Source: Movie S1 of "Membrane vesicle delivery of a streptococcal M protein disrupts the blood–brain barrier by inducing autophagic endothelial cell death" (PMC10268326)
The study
Streptococcus equi subsp. zooepidemicus (SEZ) causes meningitis in animals and humans. The authors study SzM, the M protein of SEZ, and ask how it acts on human brain microvascular endothelial cells (hBMECs), which help form the blood-brain barrier, using cultured cells and mice.

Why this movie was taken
To look at SzM made inside the host cell rather than added from outside. hBMECs were transfected with a plasmid expressing SzM fused to green fluorescent protein (SzM-GFP) and followed by live-cell imaging. Green reports the SzM-GFP fusion protein; the grey image is transmitted light and shows cell shape. A companion movie (Movie S2) shows hBMECs expressing GFP alone. Single panel. The clock, printed sideways at the top right, appears to run from 00:00:00 to 06:00:00 (read as hours:minutes:seconds) over 37 frames, about 10 min apart if evenly spaced. How long after transfection the clock starts is not stated. Scale bar 10 µm.

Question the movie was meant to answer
How do the green signal and the appearance of an hBMEC behave over time when SzM-GFP is expressed inside it?

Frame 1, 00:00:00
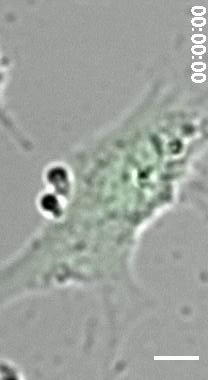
The brain endothelial cell here is alive, well spread and already making SzM-GFP at a low level. In the brain, such cells form a thin sheet sealed by tight junctions, which limits what passes from blood to tissue; in culture, this one lies largely apart from its neighbours, so the movie tests the health of a single cell rather than barrier leakage. SzM normally sits on the streptococcal surface, where M proteins are known to bind host proteins. Here the cell's own ribosomes make it from a plasmid, so any effect comes without bacteria or added protein, and the GFP-only companion movie helps separate SzM's effects from those of GFP and transfection.

The cell is flat, drawn out into tapering extensions and without swelling or blebs, so its adhesions and cytoskeleton are evidently holding. SzM-GFP is faint and diffuse, strongest over the central, probably thicker cytoplasm, with no clear concentration at the cell edge or in a defined organelle. The dark granules and small vacuole-like bodies clustered toward one end could be lysosomes, endosomes or transfection residue. Two rounded, refractile bodies about 5 µm across touch the cell's flank without evident GFP; they are probably remnants of dead cells.

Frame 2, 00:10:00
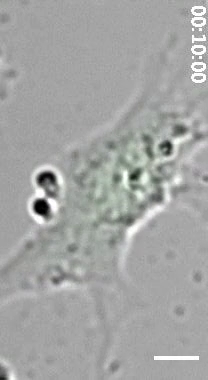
The endothelial cell stays spread and anchored through these ten minutes, with no rounding, swelling or blebbing, so this low level of SzM-GFP is not yet causing visible injury. Most of the apparent displacement is shared with specks on the substrate, so it is field drift rather than migration. The granules and vacuole-like bodies largely keep their arrangement, and the two refractile bodies stay at the flank, shifting only about a micrometre relative to the substrate. The cell's thin processes look longer and sharper, which is probably mostly focus, since the substrate specks sharpen too.

SzM-GFP remains diffuse and central but is clearly dimmer: its peak falls by about a third and its summed signal by more than half. The fluorescent tint over the empty field disappears at the same time. A fusion protein is unlikely to be degraded that far in ten minutes, so focus, illumination or display scaling probably explains most of the drop, with bleaching a possible contributor. Early changes in brightness therefore say little about how much protein the cell holds.

The neighbouring cell, by contrast, loses the slender process that pointed toward this one. It has probably pulled in a trailing tail as its adhesions released, which is ordinary in motile cells; most of that neighbour lies outside the field, so its SzM-GFP status is unknown.

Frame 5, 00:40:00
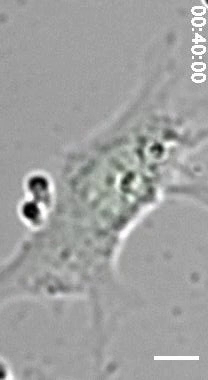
The endothelial cell remains alive and anchored over these thirty minutes, but its body is creeping slowly between fixed ends. Measured against specks on the substrate, the vacuole-like bodies and the concave flank shift by roughly 1.5 µm, while the long thin processes hold nearly the same ground. That suggests actomyosin tension pulling the central cytoplasm along within standing adhesions, as unstressed cells also do. The process on the concave side becomes straighter and more distinct, consistent with tension, although focus may contribute. The two refractile bodies travel with the cell, so they are probably stuck to its surface rather than to the dish.

Granules stand out more clearly around the central cytoplasm, through modest rearrangement or a focus change. SzM-GFP stays faint, diffuse and strongest centrally, with no aggregates and no net rise, so synthesis is not visibly outpacing loss or bleaching. The cell shows no blebbing, swelling or rounding, and so no visible toxicity yet.

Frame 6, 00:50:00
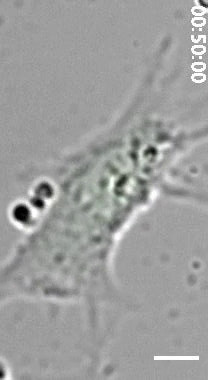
The endothelial cell keeps creeping while staying well spread. Relative to substrate specks, its vacuole-like bodies and concave flank move another micrometre or so toward the opposite side, where the refractile bodies sit. Its long processes still span nearly the same ground, as expected if actomyosin pulls the body along between standing adhesions. A very faint fringe beyond the leading flank could be a thin lamella, but it is too weak to call protrusion.

The refractile bodies rearrange: one moves outward while the other swings in against the cell, and a smaller dark body is now distinct between them. My earlier reading that they travel with the cell as attached passengers was too simple; they are probably loosely tethered debris, tugged by the membrane or simply tumbling. Nothing shows them budding from this cell or being engulfed.

SzM-GFP stays faint, diffuse and central with no clear rise, and the cell shows no blebbing or swelling, so there is still no visible toxicity.

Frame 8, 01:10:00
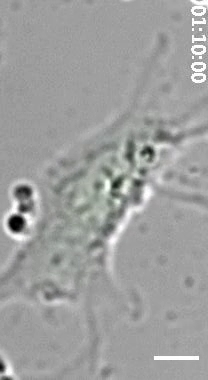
The endothelial cell now extends its leading flank while its rear nearly stops. Relative to substrate specks, the concave flank and the larger vacuole-like body barely move, but a thin, pale margin spreads a few micrometres outward on the opposite side, carrying small granules with it. This strengthens the earlier hint of a lamella; actin polymerization against the membrane is the probable driver. The refractile bodies shift outward and swing into line along the new margin, probably pushed by it, which fits loosely tethered debris.

Behind the cell, the strands that run outward from the concave flank now stretch farther across the dish. They are probably retraction fibres, thin membrane tubes left attached where the flank has withdrawn. A short curved strand also appears there in the last ten minutes; it could be a new process or debris settling into focus. Along the lower margin, a dark bar looks like a small ring again, much as it did at the start. It is therefore probably a lasting vesicle or membrane fold seen at changing focus or angle, and not a new ruffle.

SzM-GFP stays faint, diffuse and central, with no clear rise. A cell that can still protrude and hold its adhesions shows no visible toxicity at this level.

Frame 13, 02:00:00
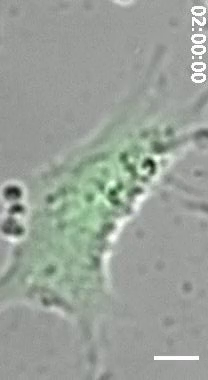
The endothelial cell now accumulates SzM-GFP, the first sustained rise in the movie. The fusion is faint until about 01:30, edges up at 01:40, then climbs in similar steps through 01:50 and 02:00 to roughly three times its peak level at 01:10, passing its brightness at 00:00 by about 01:50. It is strongest in the central cytoplasm but reaches the thinner margins and the bases of the processes. Synthesis and GFP maturation have probably begun to outpace loss. Substrate specks stay equally sharp, so refocusing is an unlikely cause, and the slight tint over the background is small beside the gain in the cell. A change in illumination or display scaling, as probably dimmed the signal at the start, cannot be excluded. The signal remains diffuse, without distinct aggregates or an obvious membrane rim.

The cell does not visibly suffer: it stays spread, with no blebbing or swelling. Its vacuole-like bodies wander by up to about a micrometre but end within about half a micrometre of where they were at 01:10, so the earlier creeping has paused. The short curved strand beyond the concave flank disappears within ten minutes, through retraction, detachment or loss of focus.

Beside the cell, the densest refractile body abruptly becomes two mottled lumps between 01:30 and 01:40 while its companions stay dark. It probably collapsed or turned over, consistent with debris.

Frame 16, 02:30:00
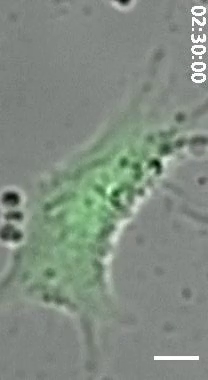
The endothelial cell keeps accumulating SzM-GFP, which supports the rise at about 02:00 being real expression rather than a passing focus shift. Most of the gain comes by 02:10, and the signal then roughly holds; the stronger look at 02:30 partly reflects dimmer transmitted light. The fusion stays strongest in the central cytoplasm, which is probably thickest or richest in newly made protein, and forms no distinct aggregates or membrane rim. A rise that levels off this soon is quick for protein synthesis, so an imaging change could still account for part of it.

The cell body now creeps back toward the end where the vacuole-like bodies cluster, reversing its earlier direction. The body nearest that end and a granule far from it both move about 1.6 µm relative to substrate specks, and the middle body about 0.7 µm, while the refractile bodies stay put. Motion shared by both ends of the cell suggests cytoplasm drawn along by actomyosin tension. Dark granules also spread out and line up along the base of the process at that end, perhaps by vesicle transport along microtubules. The middle vacuole-like body opens into a wider crescent, perhaps by swelling or turning, which is too little to call vacuolation.

The cell remains spread on its long processes without blebbing or rounding, so the higher SzM-GFP level is not yet visibly toxic.

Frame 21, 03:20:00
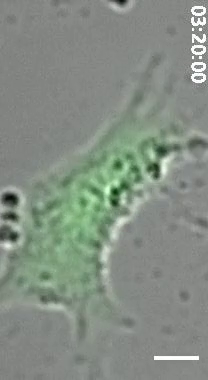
The endothelial cell is now remodelling its anchorage while SzM-GFP holds near its recent plateau. The process farthest from the vacuole-like bodies thins: its thick basal part shortens by roughly 5 to 6 µm, mostly by 02:50, but a faint bead stays on the dish at about the old tip. Cytoplasm has probably drained back while the tip's adhesion held. Beside its base, a faint, thin skirt of SzM-GFP-containing cytoplasm persists, and by 03:20 a short new or newly focused process stands out at the skirt's edge, near the concave flank. At the end with the vacuole-like bodies, one slender process stays visible through 03:10 and is gone at 03:20, while two neighbouring processes remain. Released adhesions and contraction could explain that loss, although focus may contribute.

The body moves only about a micrometre relative to substrate specks, so these are local changes, not whole-cell rounding. Motile cells turn over processes this way, and the GFP-only cell of the companion movie also withdraws a long process without dying, so this cannot yet be called SzM injury.

The widened crescent of 02:30 closes into a compact dark pair by 02:40 and stays so, which argues against the swelling I suggested. SzM-GFP remains diffuse and strongest centrally, without aggregates, and the cell shows no blebbing or progressive vacuolation.

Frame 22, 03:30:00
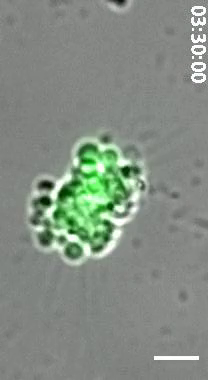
The endothelial cell abruptly lets go of the dish, contracts and blebs, its first clear sign of injury. Within ten minutes its long spread body collapses into a cluster about 25 µm across, ringed by rounded blebs of roughly 2 to 5 µm, several containing SzM-GFP. Only faint radial streaks remain where the processes lay, probably retraction fibres; those beyond the former concave flank were there before the collapse and have not moved. Strong actomyosin contraction has probably overcome the adhesions and driven cytoplasm out where membrane detached from the cortex. In apoptosis, caspase cleavage of ROCK1 drives such contraction and blebbing (PMC11139034); mitotic rounding is normally smoother.

SzM-GFP peaks almost three times brighter, but its area halves and its summed signal hardly changes. The same protein now lies in a thicker body, so no burst of synthesis is needed and no gross membrane rupture has let it escape. The refractile bodies are drawn inward with the flank by about 8 µm, supporting a tether to the cell.

The collapse comes about 100 minutes after the SzM-GFP rise. In the companion movie, a cell with bright GFP alone stays spread and motile for six hours, so GFP and imaging are not enough to kill every cell. SzM toxicity is therefore plausible, but one cell of each kind cannot rule out transfection stress or chance.

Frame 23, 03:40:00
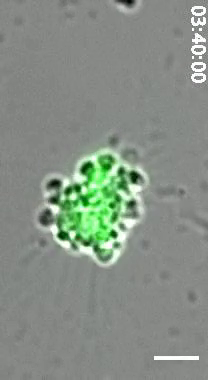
The endothelial cell stays collapsed and keeps remodelling its blebs, so the detachment was not a brief contraction followed by respreading. After allowing for about 2 µm of field drift, the body stays roughly in place and pulls in slightly at one end. Around it, blebs change: the round SzM-GFP-containing one at the lower flank is no longer recognizable, another protrudes nearby, and more small rounded bodies crowd the edge. In other blebbing cells, cortex breaks and reassembles within a minute or two, so ten-minute sampling cannot follow each bleb. Such turnover would need ATP and working actomyosin, which fits apoptotic execution, but nothing here reports caspases.

SzM-GFP remains bright in the compact core, without ballooning or a sudden loss, arguing against lytic rupture so far. Several dark outer bodies carry little SzM-GFP; they may be blebs poor in it or the tethered debris. The faint streaks on the dish persist, consistent with retraction fibres still anchored there.

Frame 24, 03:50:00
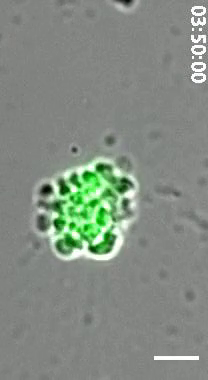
The detached endothelial cell is still contracting and blebbing, now with fewer, larger blebs on its lower side. After correction for drift of less than a micrometre, the upper end pulls in by about 2 µm and the lower by about 1 µm. Two broad lobes, roughly 5 to 7 µm across and containing SzM-GFP, replace the single bleb and small bodies along the lower edge. Small blebs may have merged, or weakened cortex may have let cytoplasm push membrane out over a wider area.

SzM-GFP stays bright, so the cell has still not visibly lysed. Its patchier look probably reflects overlapping blebs and folded cytoplasm rather than aggregates. The two dark bodies at the flank keep their places with little SzM-GFP, which favours tethered debris over blebs.

The streak below the cell is no longer evident, perhaps because a retraction fibre detached or left focus, while traces on the other side persist. A new small speck beyond the upper margin could be a shed fragment or floating debris.

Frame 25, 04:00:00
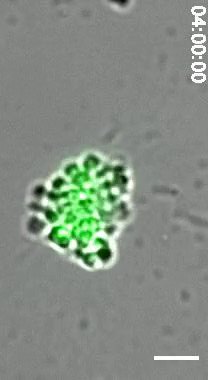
The detached endothelial cell stops shrinking and pushes outward again while its surface keeps blebbing. After correcting for about 1 µm of drift, its upper end advances by 1 to 2 µm and its lower end by nearly 3 µm. The two broad lower lobes do not last: one becomes a compact, SzM-GFP-rich lobe, the other a protruding cluster of smaller bodies, and separate round blebs now line the upper margin. Continued pressure and contraction probably drive cytoplasm through weak cortex, while deepening constrictions may be starting to partition the cell as in apoptosis. No fragment visibly separates.

SzM-GFP stays bright in the core, so the cell has not visibly lysed, but several outer bodies carry little of it. One in the lower cluster is very dark; it could be a protein-poor bleb, packed organelles or condensed nuclear material, which only a DNA label could settle.

The new speck noted at 03:50 is gone, favouring floating debris. Streaks on the dish persist, consistent with anchored retraction fibres.

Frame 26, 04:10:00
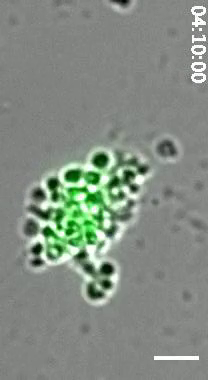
The detached endothelial cell is now breaking up into a looser cluster, which strengthens the case for the partitioning suggested at 04:00. Its lower cluster extends about 7 µm on a narrow, beaded stalk, and small bodies fan out some 3 µm at the upper flank. Round blebs containing SzM-GFP stand out more separately along the upper margin. In apoptotic monocytes, beads-on-a-string protrusions are sheared into apoptotic bodies (PMC4490561); something similar is probable here, though ongoing contraction and weak cortex could also pinch out such strings. The stalk still joins the cell.

A separate mottled body about 4 to 5 µm across appears beyond the upper flank without evident SzM-GFP. It may be a shed fragment, but its release was not seen, so drifting debris is equally possible.

SzM-GFP persists in the core and its total is unchanged, arguing against wholesale lysis. The beads on the stalk carry only about a fifth of the core's brightness, yet more than most of the tethered debris. They therefore probably hold some SzM-GFP-containing cytoplasm and look faint partly because they are thin. The nearby streaks fade or vanish, perhaps because retraction fibres released or left focus.

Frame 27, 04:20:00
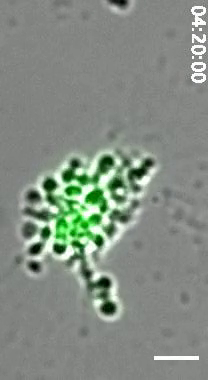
The endothelial cell keeps dividing its cytoplasm into separate bodies, now with less continuous material between them. After allowing for slightly under 1 µm of drift, the beaded string at its lower end extends about 3 µm further and its beads spread apart on a thinner stalk, while the cluster at the upper flank reaches out another 2 to 3 µm. This directional stretching fits apoptotic fragmentation. The bodies on the opposite margin hardly move, so the spreading is local, and no fragment is clearly seen coming off.

SzM-GFP narrows to a smaller central patch plus one or two rounded lobes, while most outer bodies stay weak. Partitioning of cytoplasm, folding or focus could produce this; it does not suggest sudden leakage through a ruptured membrane.

The mottled body beyond the upper flank is gone, so it was free in the medium, though its origin remains unknown. Faint traces beside the cell are visible again, favouring focus over fibre release for at least some of the fading at 04:10.

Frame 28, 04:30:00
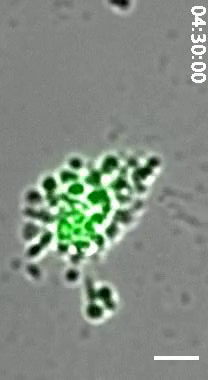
The endothelial cell keeps fragmenting, and its lower beaded string now seems to be parting from the core. The stalk's upper end fades into a narrow gap, and the last bead swings about 3 µm sideways so that the beads bunch together. The stalk has probably broken or thinned into a slack tether, although a link out of focus could remain. A round body about 3 µm across now sits beside this gap with no visible bridge. It probably pinched off from the stalk or the neighbouring edge, making it a good candidate for an apoptotic body, but its release fell between frames.

Elsewhere the cell changes less: the upper flank cluster reaches out another 1 to 1.5 µm, and two bodies on the opposite margin join or overlap into a dumbbell.

SzM-GFP stays bright in the core and its smooth, rounded lobes, so those compartments probably remain sealed; most outer bodies still carry little. The streaks on the dish sharpen again, confirming that focus explains at least part of their earlier fading.

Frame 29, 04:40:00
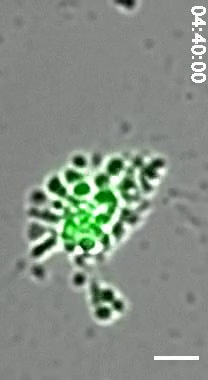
The endothelial cell's fragmentation slows: the cluster holds its overall shape while its parts round up and separate locally. After allowing for just over 1 µm of drift, the upper flank tip hardly advances and the smooth SzM-GFP lobes keep their places. The lower beads move apart from one another, but the group shifts only about 1 µm. Fully free fragments would probably drift away, as the earlier mottled body did, so a thin membrane tether or sticking to the dish probably holds them. The round body beside the gap also stays close.

Among the blebs, a small body now stands apart on one margin, probably pinched from neighbouring cytoplasm, and the dumbbell straightens into a smoother rod, by fusion or by turning. At the core's lower edge, a flattened SzM-GFP lobe becomes rounder, consistent with a membrane-bounded compartment sealing or swelling slightly.

SzM-GFP remains in the core and lobes, still arguing against wholesale lysis. Slower change may reflect waning ATP or contractility, but one interval cannot show that.

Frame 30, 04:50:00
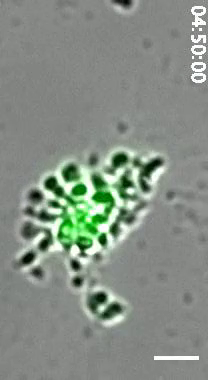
The endothelial cell is still splitting its cytoplasm into separate bodies, mainly along its edges, so the slowdown at 04:40 was not an end to fragmentation. After correcting for about 0.7 µm of drift, the smooth rod at the margin becomes two bodies, the outer one lying about 1 to 1.5 µm farther out. This makes the fusion I suggested less likely: the rod was probably two linked blebs, or one process that stretched and pinched.

Elsewhere, bodies gather. Two blebs on the upper margin give way to one about 4 µm across, and the four lower beads now look like two larger ovals; fusion or overlap could explain either. Below the core, a small body moves outward to line up with the round body near the gap, so a thin tether may still hold that candidate fragment. A new dark speck beyond the opposite flank has no visible origin.

The core and its smooth lobes barely move and keep SzM-GFP, so those compartments probably remain sealed.

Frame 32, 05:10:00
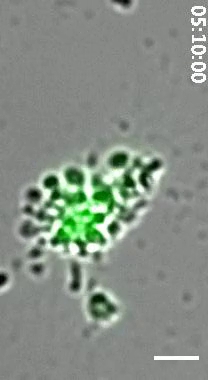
The endothelial cell now stretches one marginal fragment well away from its body. The outer bleb of the pair noted at 04:50 is probably the dark body that lies about 6 to 7 µm farther out by 05:00, trailing faint beads back toward the core. It then moves only about 1 µm by 05:10, as the intermediate beads lose visible continuity. A membrane tether probably extended and thinned into beads, as in apoptotic fragmentation, although the release itself is not resolved.

Elsewhere, separation partly reverses. The two small bodies below the core become one rod, supporting a link between them, and the more distant cluster compacts from about 9 to 7 µm around a paler centre, through fusion, folding or overlap.

SzM-GFP stays bright in the core, so gross leakage is still not evident. Two smooth lobes lose their outlines and blend into it, however, so my earlier suggestion that they were sealed compartments looks too strong.

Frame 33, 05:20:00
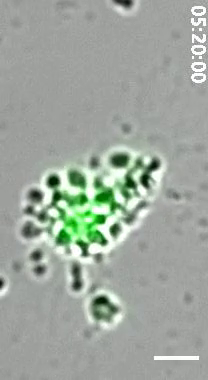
The endothelial cell's remains largely hold their shape now, with slow local pinching rather than large extensions. After correcting for less than 0.5 µm of drift, the core and its marginal blebs stay nearly in place. Below the core, the rod narrows midway into two rounded beads, as expected when membrane tension pinches a thin cytoplasmic strand. This supports two linked blebs, though the connection remains. On the neighbouring flank, a small bead between the core and a pair of bodies is no longer visible; that pair has perhaps lost its link, or the bead merged or left focus. The most distant dark body on that side moves outward by about another 1 µm. The larger cluster below stays rounded.

SzM-GFP persists in the core without clear loss, and its two lower lobes regain slightly sharper outlines, so focus or overlap explains at least part of their earlier blending. Waning contractility is probable, but secondary membrane rupture is still not evident.

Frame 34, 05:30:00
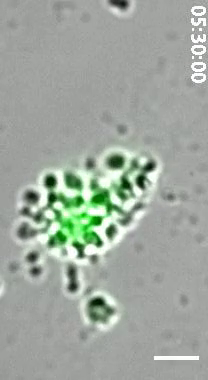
The endothelial cell's remains are now almost static, with only fine division still visible inside the cluster. After correcting for about 1 µm of shared drift, the core, most marginal blebs, the two linked beads below the core and the larger separate cluster keep their places. The most distant dark body leaves the field mainly through that drift, so it need not have moved farther from the cell.

The clearest change is at the core's lower edge, where one SzM-GFP-containing lobe becomes a brighter inner part and a darker outer part with little SzM-GFP. A constriction probably formed between them, although turning of overlapping blebs could look similar. An oval bleb on the upper margin also becomes rounder, as expected if membrane tension relaxes its shape.

Quiet over two intervals makes waning ATP or contractility more likely, without proving it. SzM-GFP persists in the core, so wholesale leakage, as in secondary necrosis, is still not evident.

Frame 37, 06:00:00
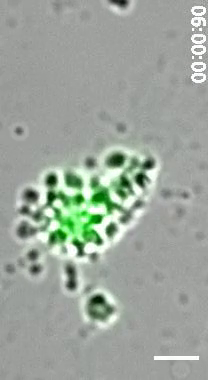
The endothelial cell's remains have all but stopped moving, ending half an hour in which the core, the marginal blebs and the larger separate cluster hold their arrangement. This longer quiet makes exhausted ATP or contractility more likely, though fragments stuck to the dish would also stay still. The divided lobe at the core's lower edge persists, so that partition was not a passing turn of overlapping blebs.

Only fine strands still shift. Beside one flank, a small body resolves into two beads whose spacing widens, shortens and widens again, as expected of a slack tether. Near the opposite lower flank, an outer bead moves out by under 1 µm.

SzM-GFP stays bright in the core with no loss in total over this half hour, so gross leakage is still not evident, although protein bound to membranes could remain after rupture. Rising SzM-GFP, then collapse and fragmentation, fits apoptosis-like death caused by intracellular SzM. The companion GFP-only cell supports this by staying spread and motile for its whole six hours with bright GFP. One cell of each kind cannot prove cause, however; that needs counts over many cells and a caspase or membrane-permeability marker.

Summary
Brain endothelial cells stay flat by balancing actomyosin tension against adhesions. Here a plasmid makes one such cell produce SzM-GFP internally, without bacteria. From 00:00 to 01:40 the cell is spread, creeps a few micrometres, extends a thin margin near 01:10, and carries only faint, diffuse fusion protein; the drop in brightness in the first ten minutes is probably an imaging change. SzM-GFP rises from about 01:40 to 02:10, then roughly holds while the cell keeps its shape and creeps partly back. One process thins, mostly by 02:50, and another disappears by 03:20. Between 03:20 and 03:30 the cell collapses into a blebbing cluster about 25 µm across, probably because contraction overcomes its adhesions. It does not respread. Blebs turn over until about 04:00. From 04:10 to 05:10 beaded strands extend and cytoplasm divides into bodies, some with no visible bridge to the core. By 06:00 the remains are nearly still, perhaps from exhausted ATP. Total SzM-GFP hardly changes at the collapse and falls by only about a tenth by the end, so wholesale lysis is not evident. The course resembles apoptosis.

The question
The movie answers the descriptive question clearly for one cell. SzM-GFP is faint at 00:00, diffusely raised by 02:00, and almost three times brighter at its peak after the collapse at 03:30, because about the same amount of protein lies in half the area. The cell is spread at 02:00, contracted and blebbing at 03:50, fragmenting at 04:40 and nearly static at 06:00. Whether SzM causes this is answered only partly. In the GFP-only movie, a cell with displayed GFP brighter than this cell had before its collapse stays spread, moves, and extends and withdraws processes for six hours without blebbing. That argues against GFP and imaging as sufficient causes, if both were imaged alike, but each movie shows one cell, and transfection stress or chance remain. Apoptosis is inferred from shape alone, and barrier leakage is not tested by an isolated cell.

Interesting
1. The cell tolerates raised SzM-GFP for about 100 minutes, then collapses within one ten-minute interval. This could reflect a threshold, such as caspase commitment. I am sure of the sequence, less of when the protein really rose, since display or illumination may shape the curve, and unsure of the cause. Inducible expression with a live caspase reporter, with and without caspase inhibition, would test it.

2. SzM-GFP stays concentrated in the core, while beads on the strands show only about a fifth of its brightness (04:10, 06:00). It may bind internal structures, or thin bodies may simply hold less protein. Some dim bodies at one flank are debris that was there before the collapse. I am fairly sure of the pattern and unsure of its meaning. Confocal imaging with a co-expressed free fluorescent protein, organelle markers and a DNA stain would separate these.

3. Fragments leave on beaded strands, yet many remain nearby (04:10 to 06:00), so thin tethers or adhesion to the dish may hold them. Similar strings in apoptotic monocytes are sheared into apoptotic bodies that lack nuclear contents (PMC4490561). I am fairly sure of the strands, less of the tethers. Faster imaging with a membrane dye, gentle flow, and ROCK or pannexin inhibitors would test how they form and separate.

